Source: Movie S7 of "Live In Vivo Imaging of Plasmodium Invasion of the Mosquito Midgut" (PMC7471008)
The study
The authors mount whole, living, blood-fed Anopheles gambiae females (G3 strain; head, legs and wings removed) and image the midgut through the cuticle by confocal microscopy, to follow malaria parasites (ookinetes) and the midgut cells they meet.

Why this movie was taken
It is part of the work on the actin cytoskeleton of midgut cells after infection. Mosquitoes were fed dyes, then fed on a mouse infected with Plasmodium berghei-mCherry. Red: parasites. Green: midgut cells (CFDA-SE). Cyan: F-actin (SiR-actin). Two clips, labelled 7A (scale bar 5 µm) and 7B (scale bar 10 µm), are shown one after the other, each with a printed clock (hours:minutes:seconds), which probably restarts for 7B. Z-stacks had 1 µm steps; the paper gives 30 s between stacks for invasion and 5 min for actin experiments, but not which applies to each clip. Imaging was at about 22 °C, starting 22 or 24 h after the blood meal.

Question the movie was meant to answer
Where are the parasites relative to the midgut cells over time, and what does the F-actin signal do around them?

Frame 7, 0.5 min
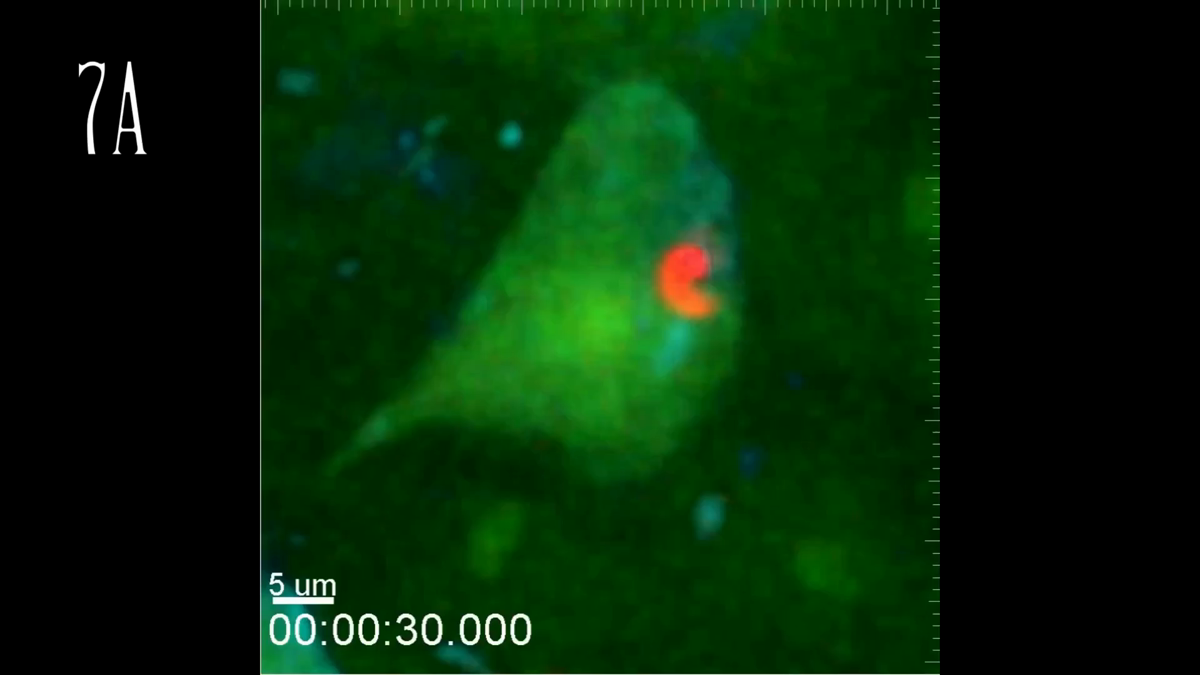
The midgut wall is a single layer of epithelial cells, with microvilli facing the blood meal and a basal lamina facing the hemolymph. *Plasmodium berghei* ookinetes, motile and banana-shaped, must cross it to become oocysts under that lamina. In other work they glide using the parasite's own actin-myosin motor, and invaded cells are damaged, undergo apoptosis and are pushed into the lumen while actin helps neighbours close the gap. Here CFDA-SE, trapped after esterases cleave it and bound to proteins, fills midgut cells, mCherry marks the parasite, and SiR-actin reports F-actin, so the clip tests whether the host cytoskeleton reorganizes around the parasite.

At 30 s a single ookinete lies curled into a tight C about 6 µm across, overlapping the margin of one midgut cell. The curl fits an ookinete bending as it moves, though one frame cannot show motion. The cell holds far more dye than its neighbours and tapers into a thin process, perhaps because it is damaged and pulling away, although uneven loading or a different cell type could also explain it. F-actin forms a short streak beside one end of the parasite, with diffuse signal along the nearby margin, but no ring encloses it. Without a side view, the parasite could be inside, above or below the cell.

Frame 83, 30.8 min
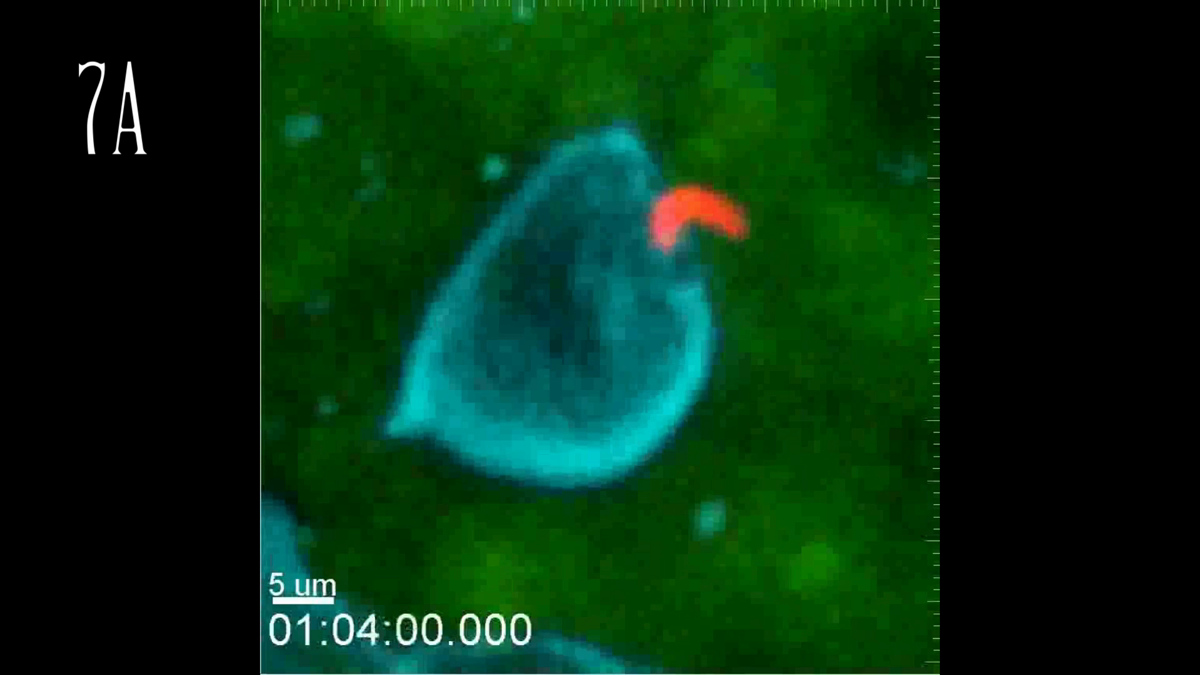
The invaded-looking cell is probably dying, and it rearranges its cortex before it leaks. An F-actin rim builds from the first minutes and is nearly full by about 0:25 on the clock, whereas most CFDA-SE is lost afterwards, between about 0:20 and 0:47, while neighbours keep theirs. Cortical actin assembly therefore seems to precede the loss of labelled protein through a damaged membrane, though strong SiR-actin can hide some dye and quenching could contribute. Diffuse SiR-actin inside falls with the dye, then partly returns after about 0:55. The tapered process shortens by about 5 µm, which fits actomyosin contraction.

The ookinete tumbles in depth early on, its profile shrinking and lengthening again at about 0:09 and 0:21, which suggests active gliding. Between 0:14 and 0:31 a faint mCherry body separates from its inner end, crosses about 10 µm of the cell and vanishes. It may be shed material or part of another, mostly out-of-volume parasite. The ookinete ends with one end at the cell edge, moving little after 52 min. The rim is indented there, with no actin ring enclosing it.

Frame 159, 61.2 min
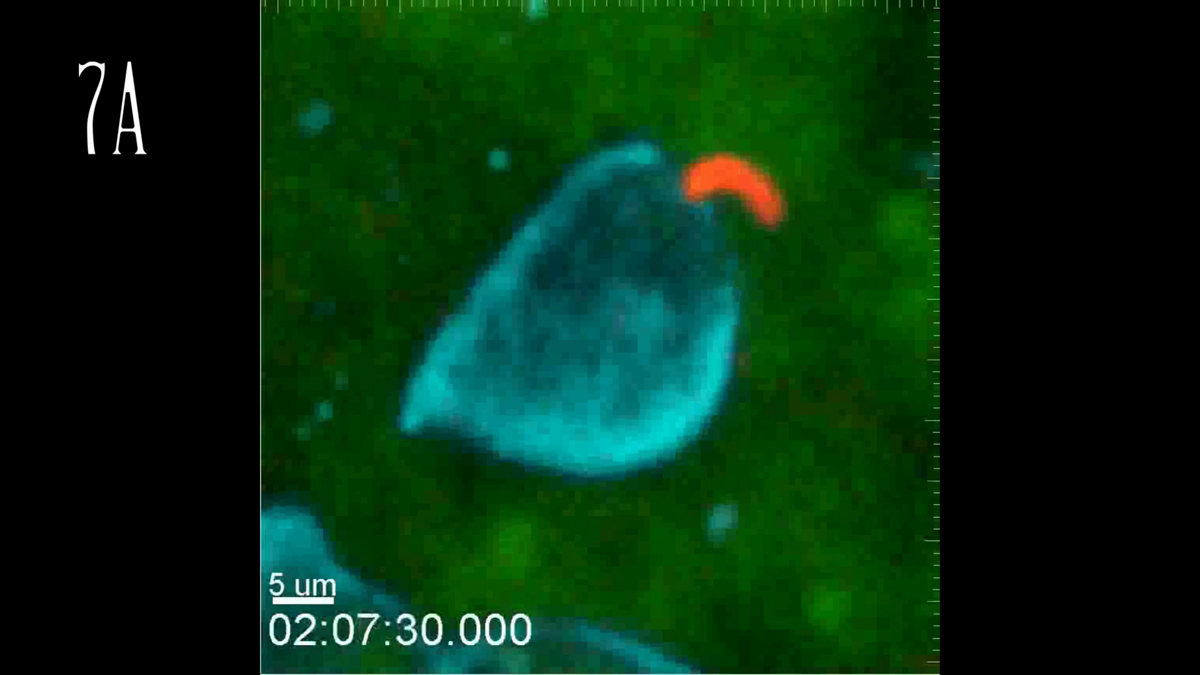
The ookinete has almost cleared the damaged cell, but it is now barely advancing. Its inner end, which overlapped the cell at 64 min, withdraws to the margin by about 85 min as the parasite briefly straightens. It then bends again and stays against the cell's edge, having shifted only about 3 µm relative to the tissue in an hour. In other work, gliding ookinetes cover micrometres per minute, so this one is probably paused or obstructed, though slow movement in depth would be missed.

The indentation smooths out once the parasite leaves, but the F-actin rim does not reseal there. The weak stretch widens from roughly 9 to 12 µm, while F-actin stays strong in the opposite half, perhaps reflecting local cortical damage or a tilted margin. The cell shortens slightly and its process blunts, so contraction has slowed. CFDA-SE does not return, consistent with lasting injury. Neighbours form no visible actin cable, and extrusion is not seen.

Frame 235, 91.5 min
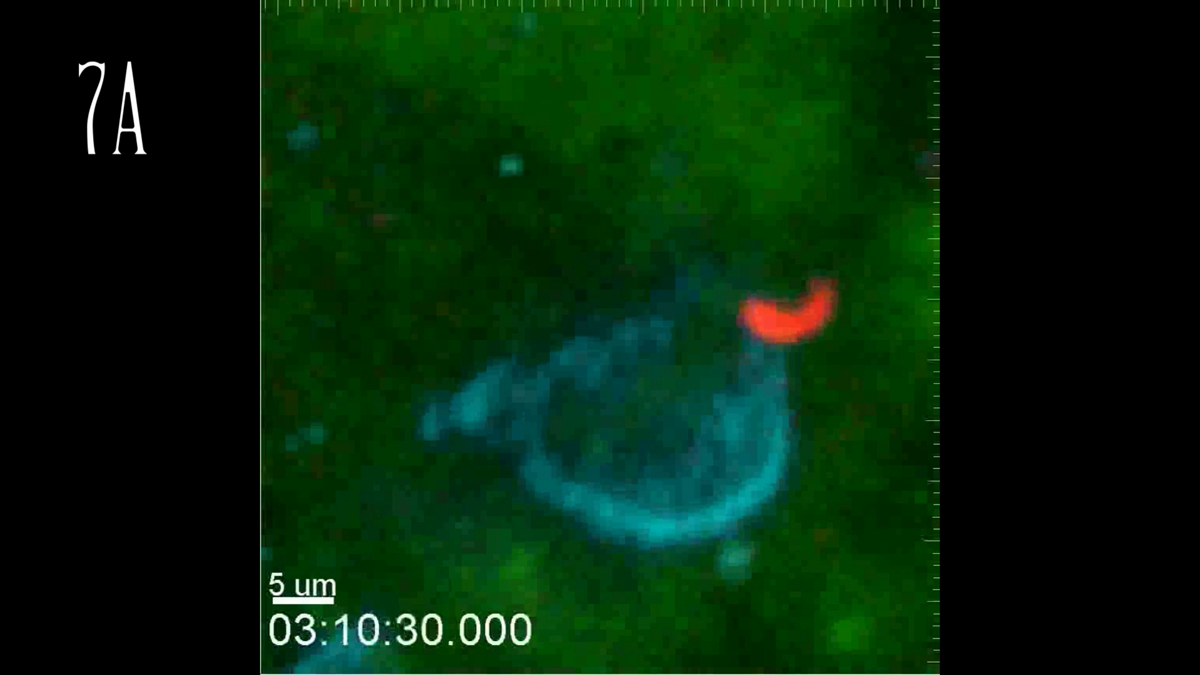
The damaged cell is now collapsing, and its cortex is breaking down. From about 2:29 on the clock, F-actin fades at the end nearest the parasite and along the adjoining flank, leaving wisps by 3:10, while the opposite rim persists as a thinner crescent. The cell's outline shortens from about 28 to 20 µm, and its blunt process becomes a necked, beaded stub, probably as cortex and membrane fragment. CFDA-SE-labelled tissue shows through where the cell has faded. Neighbours may be closing in beneath a cell that is leaving the layer, but strong F-actin had hidden dye in this view, so the tissue could have been there all along. Another actin-rich cell nearby also fades and shifts, so a change in depth could contribute, and extrusion is not established.

The ookinete has not left, contrary to my "almost cleared" reading. It slides roughly 10 µm along the receding margin and turns through nearly half a circle, fastest after 2:49, bringing one end back to the cell edge. Slow circular gliding would explain this, though the collapsing cell could also drag it. No F-actin ring forms around it.

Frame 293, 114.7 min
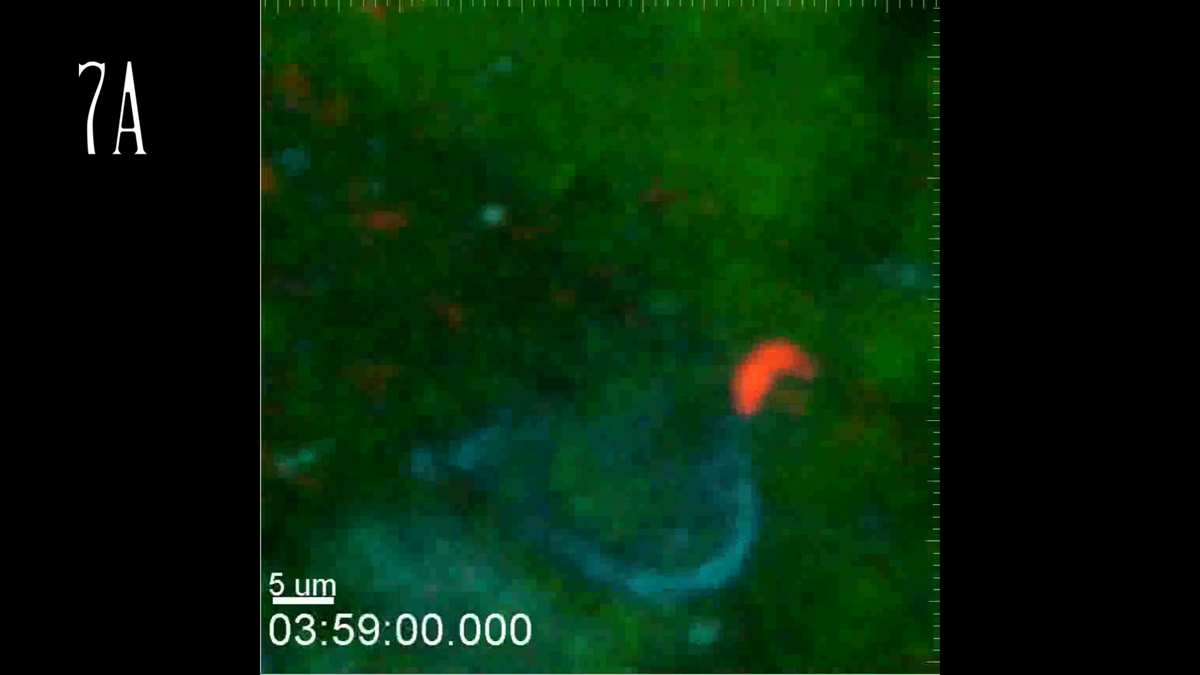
The damaged cell is now losing F-actin more than it is shrinking. Its remaining crescent thins and dims steadily from about 3:35 on the clock, and the beaded stub becomes faint, while the cell narrows only slightly. Probably its cortical actin is depolymerizing as it dies. Small actin spots nearby persist, which argues against bleaching alone, but diffuse F-actin signal grows in the adjacent tissue, so the cell could also be sinking out of the imaged depth. Weak CFDA-SE signal appears within its outline as the overlying F-actin fades, and probably comes from tissue above or below it.

The ookinete stays at the end of the crescent but reverses its bend: it straightens by 3:30, then curves the opposite way by 3:35 and largely holds that shape. Active flexing or rolling about its long axis would explain this. Much of its apparent travel is shared drift of the tissue, about 4–6 µm, so it makes little headway. No F-actin ring surrounds it, and neither escape nor extrusion is established.

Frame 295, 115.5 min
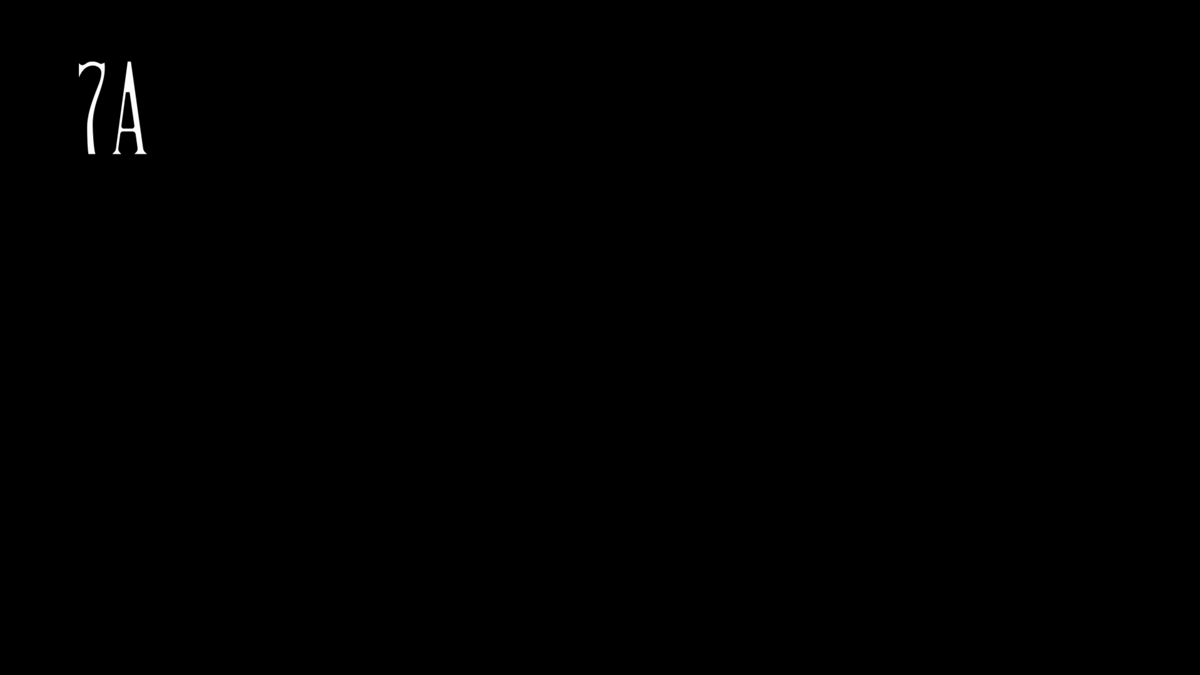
The tissue gives no new information here. Clip 7A has ended and even the brightened frame holds no mCherry, CFDA-SE or SiR-actin signal, so this blackout is an edit between clips, not parasite loss or cell death.

The last view, at 3:59 on the clock, leaves the story unfinished. The ookinete is still bent against one end of the damaged cell's fading F-actin crescent, and the cell has not visibly left the epithelium. Over four hours the cell built a cortical actin rim, then lost its CFDA-SE, and later lost much of the rim, a sequence that probably reflects cortical contraction followed by membrane leakage and cortical breakdown. No F-actin ring was seen to enclose the parasite. Whether the ookinete caused the injury, and whether it reached the basal lamina, cannot be settled without depth information.

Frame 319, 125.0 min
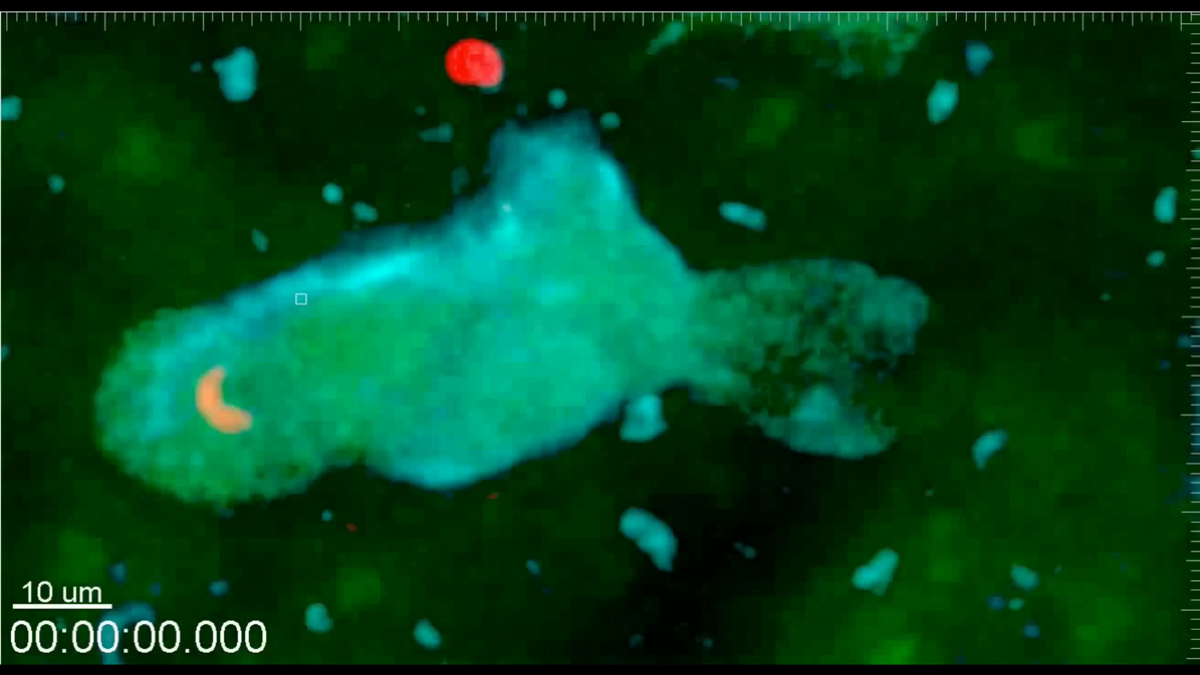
Clip 7B opens on a new scene, with its clock back at zero, so this frame sets a starting state and shows no response yet. A strongly labelled tissue mass, about 60 µm long plus a ragged extension of over 20 µm, stands out from weakly labelled surroundings. It is probably several adjoining midgut cells, or one spread and damaged cell, that retain CFDA-SE and have raised F-actin; borders between cells are not resolved.

A curled ookinete about 7 µm across lies within the outline of the mass's rounded end. Its mCherry overlaps CFDA-SE, which fits an intracellular parasite but also one above or below. F-actin is strongest along one flank and in a side protrusion, weaker around the ookinete, with no enclosing ring. The extension is mottled and full of gaps, perhaps disintegrating cytoplasm. A separate round mCherry body, about 6 µm, is probably an unconverted or rounded parasite stage.

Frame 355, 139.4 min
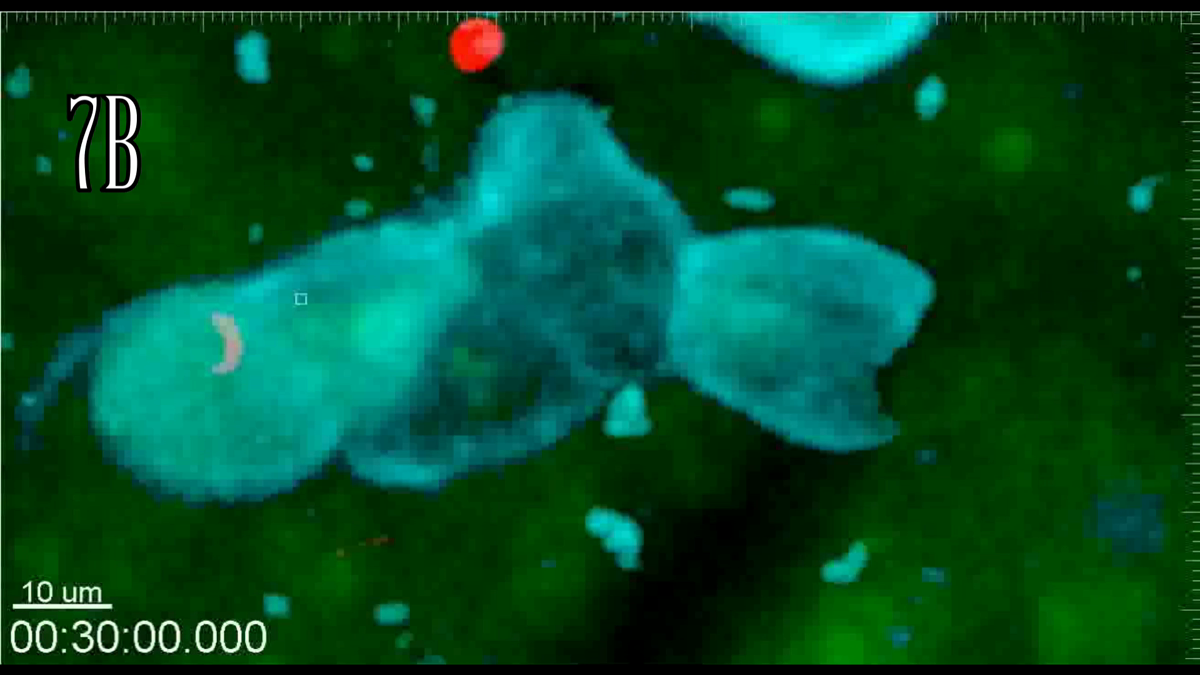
The mass now resolves into at least three adjoining cells that are changing out of step. This corrects my "disintegrating cytoplasm" reading, because the mottled extension fills in by about 0:15 into a smooth-edged cell with raised SiR-actin signal. A separate cell at the edge of view does the same by about 0:13. The middle cell starts bright, then loses CFDA-SE and its diffuse SiR-actin signal, mostly between 0:13 and 0:27, keeping an F-actin rim. The ookinete's cell gains SiR-actin while its CFDA-SE holds until near 0:30, so actin signal rises there before dye is lost. From about 0:13 it also extends a thin, curved, actin-rich process, about 13 µm long by 0:30, perhaps a retraction fibre or a leaking strand.

This resembles 7A, so the cells may be at different stages of damage, perhaps because the parasite crossed the middle cell earlier. Probe uptake could raise SiR-actin without new filaments.

The ookinete stays curled, turning steadily through roughly half a circle and shifting about 6 µm, mostly after 0:20. This fits circular gliding within its host cell's outline. No F-actin ring encloses it.

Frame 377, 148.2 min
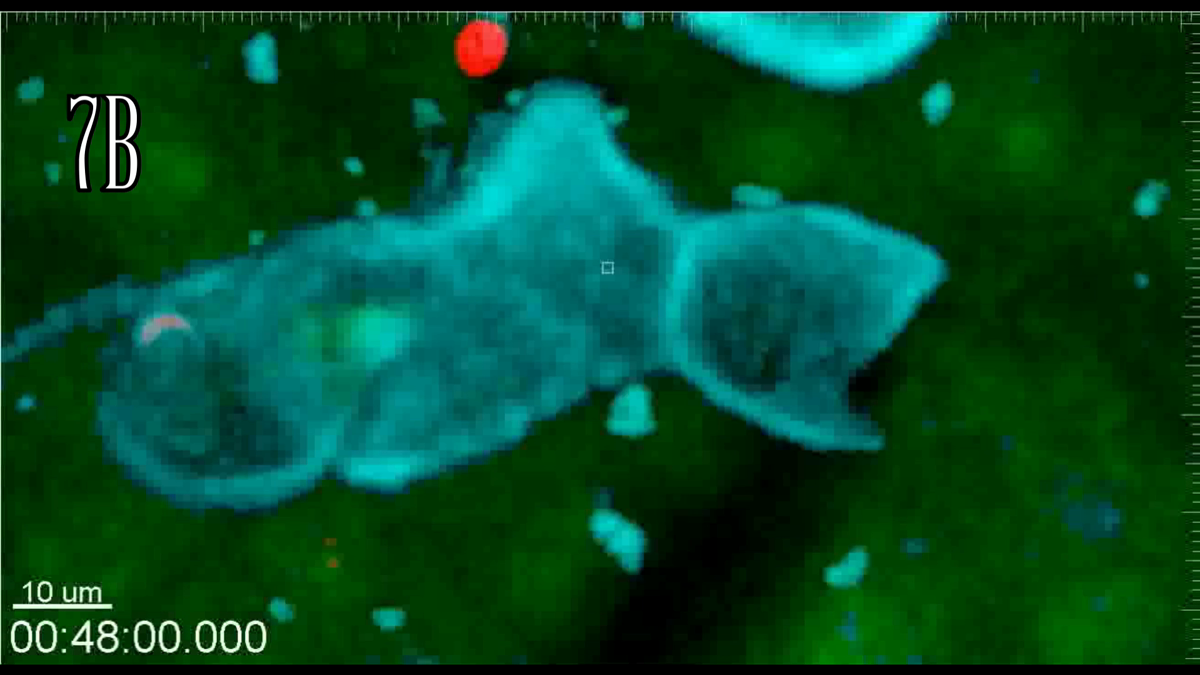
The ookinete's host cell is now going through the change its middle neighbour went through earlier, which strengthens the idea of cells at different stages of damage. Mostly between 0:33 and 0:46 on the clock, its rounded end loses CFDA-SE and diffuse SiR-actin together, leaving an F-actin rim around a dim interior. The outline barely shrinks, so soluble contents probably leak out without strong contraction. A curved F-actin wall now separates this rounded end from the adjoining lobe, which stays filled and is probably another cell. A compact CFDA-SE-rich body in that lobe, perhaps its nucleus, keeps its dye, which argues against simple bleaching. The far cell also clears to a rim, although no ookinete is seen there.

The middle cell instead regains diffuse SiR-actin as its dome narrows to a peak, which suggests contraction, possibly with a shift in depth.

The ookinete turns about 90° by 0:33, then slides to the host cell's margin, travelling roughly 6 µm in all. It may be starting to exit, beside the thin actin-rich process, which lengthens outward. No F-actin ring encloses it, and its depth is unresolved.

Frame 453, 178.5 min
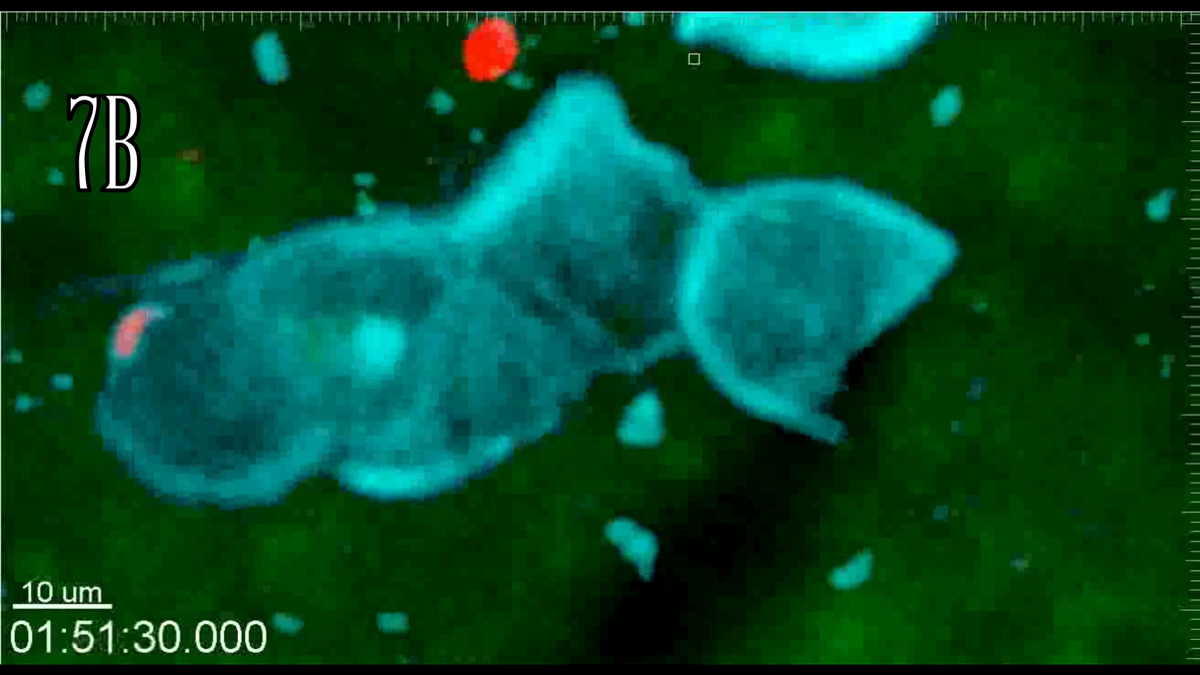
The far cell is probably contracting and rounding up. Between 0:48 and about 1:10 on the clock its lower spike retracts roughly 5 µm, while diffuse SiR-actin refills its dim interior, and then both largely stop. Its wall against the middle cell stays strongly labelled. Contraction concentrating actin, or more probe entering, would explain this, as would a depth shift.

The middle cell clears near that wall while its peak stays bright, sharpening a thin internal F-actin line, perhaps a cell border or fold. Interior SiR-actin thus falls and recovers unevenly, so it is not a simple clock of damage.

The compact body in the lobe beside the host becomes SiR-actin-rich by about 1:30, and that signal now covers its CFDA-SE, so whether it kept its dye can no longer be judged. The host outline barely shrinks.

The ookinete slides about 4–5 µm to the outer rim, mostly before 0:58, then stalls, turning slightly. It has not exited, and the actin-rich process beside it fades instead of lengthening. No F-actin ring encloses the parasite.

